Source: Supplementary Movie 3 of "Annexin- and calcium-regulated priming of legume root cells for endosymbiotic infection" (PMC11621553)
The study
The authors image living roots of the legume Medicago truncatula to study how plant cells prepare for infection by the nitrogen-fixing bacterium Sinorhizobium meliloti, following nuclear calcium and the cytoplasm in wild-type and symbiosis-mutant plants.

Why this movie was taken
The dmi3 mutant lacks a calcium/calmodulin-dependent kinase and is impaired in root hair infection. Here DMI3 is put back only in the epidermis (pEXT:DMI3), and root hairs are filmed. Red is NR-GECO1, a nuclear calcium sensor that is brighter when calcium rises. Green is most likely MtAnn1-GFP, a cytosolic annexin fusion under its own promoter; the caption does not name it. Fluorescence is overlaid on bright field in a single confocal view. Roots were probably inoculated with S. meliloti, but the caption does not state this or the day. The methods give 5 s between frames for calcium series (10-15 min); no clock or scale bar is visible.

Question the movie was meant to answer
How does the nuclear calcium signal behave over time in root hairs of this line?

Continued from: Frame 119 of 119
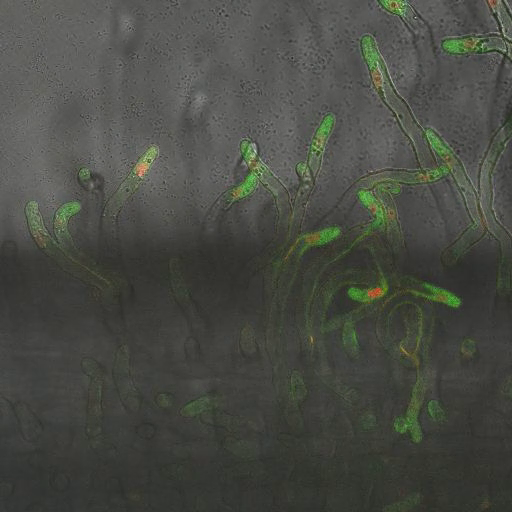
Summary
Each root hair is one epidermal cell whose nucleus repeatedly releases calcium and clears it again. In other work, CNGC15 channels release calcium from the nuclear envelope with DMI1 setting the pace (PMC11839481), MCA8 recaptures it (PMC9060481), and DMI3 decodes the spikes into infection-gene expression. Here NR-GECO1 usually rises within one frame and falls within one or two, about 5-10 s if frames are 5 s apart. The four nuclei bright at frame 1 had dimmed by frame 6, and the first repeat spikes came at frames 7-8. Across sixteen hair nuclei the median interval is nine frames (about 45 s), with half between seven and eleven. The shortest is four (about 20 s, frames 84-88). Some nuclei fall silent for far longer and then fire fully: the upper crossing hair from frame 22 to 50, the upright hair from 44 to 68, and one cluster nucleus from 23 to 80. Lulls (frames 4, 54, 62, 96) alternated with groupings (frames 7, 44, 55, 89, 110) that mostly came apart and are no stronger than independent clocks would give. Spikes were still strong at frames 117-119, about 10 min in. The hairs did not visibly grow, and the probable MtAnn1-GFP stayed tip-rich.

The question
The movie clearly shows that nuclear calcium oscillates in most bright hairs of this line, as sustained, irregular and largely unsynchronised spikes. Frames 6, 15 and 24 show repetition in one hair. The crossing hairs, together at 22 but separate at 60-63, and the overlapping hairs behind the cluster, together at 44 but apart at 55-61, show independent timing even between touching cells. The uppermost pair, aligned at 102 and 110, is the one case where weak coupling stays open. Spike number and average size change little across the movie. The frequency in seconds rests on the assumed 5 s sampling. The companion movie of inoculated wild-type hairs shows a similar rhythm, with median intervals of seven to eight frames, while the control wild-type hairs show no comparable regular spiking. That fits a normal symbiotic signal in this line, but it cannot show what epidermal DMI3 contributes: no dmi3 control without DMI3 appears, and dmi3 hairs spike in response to Nod factor in other work (PMC5835324).

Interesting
First, the nucleus of the long hair moves away from a nearly stationary tip through the movie, by about half a hair width, and that of the upper overlapping hair retreats too. Those of the lower overlapping hair and the outward-pointing hair shift slightly tipward. This could be cytoskeletal repositioning before infection or ordinary wandering. I am fairly sure of the movement but not its meaning. Longer z-stacks with actin or microtubule inhibitors, with and without bacteria, would test it.

Second, tip cytoplasm gains NR-GECO1 signal with many nuclear peaks (for example frames 63, 106, 117), while the medium just as far from the nucleus outside the hair does not brighten, so glare is an unlikely cause. NR-GECO1 was undetectable in the cytoplasm in earlier work, but a separate cytosolic sensor there showed spikes spreading from the nucleus to the hair tip (PMC5835324). Linked cytosolic rises are therefore likely, with moderate confidence. Separate nuclear and cytosolic sensors, imaged faster, would test it.

Third, the usual interval of about 45 s is at or below the 50-100 s typical of Medicago, and rapid, regular spiking accompanies the start of transcellular infection (PMC6539980). Here the spiking is rapid but irregular, several nuclei pause for minutes, and no infection thread is identifiable. These hairs may be preparing for infection, but confidence is low. Labelled bacteria and follow-up of the same hairs would show whether fast spikers become infected.

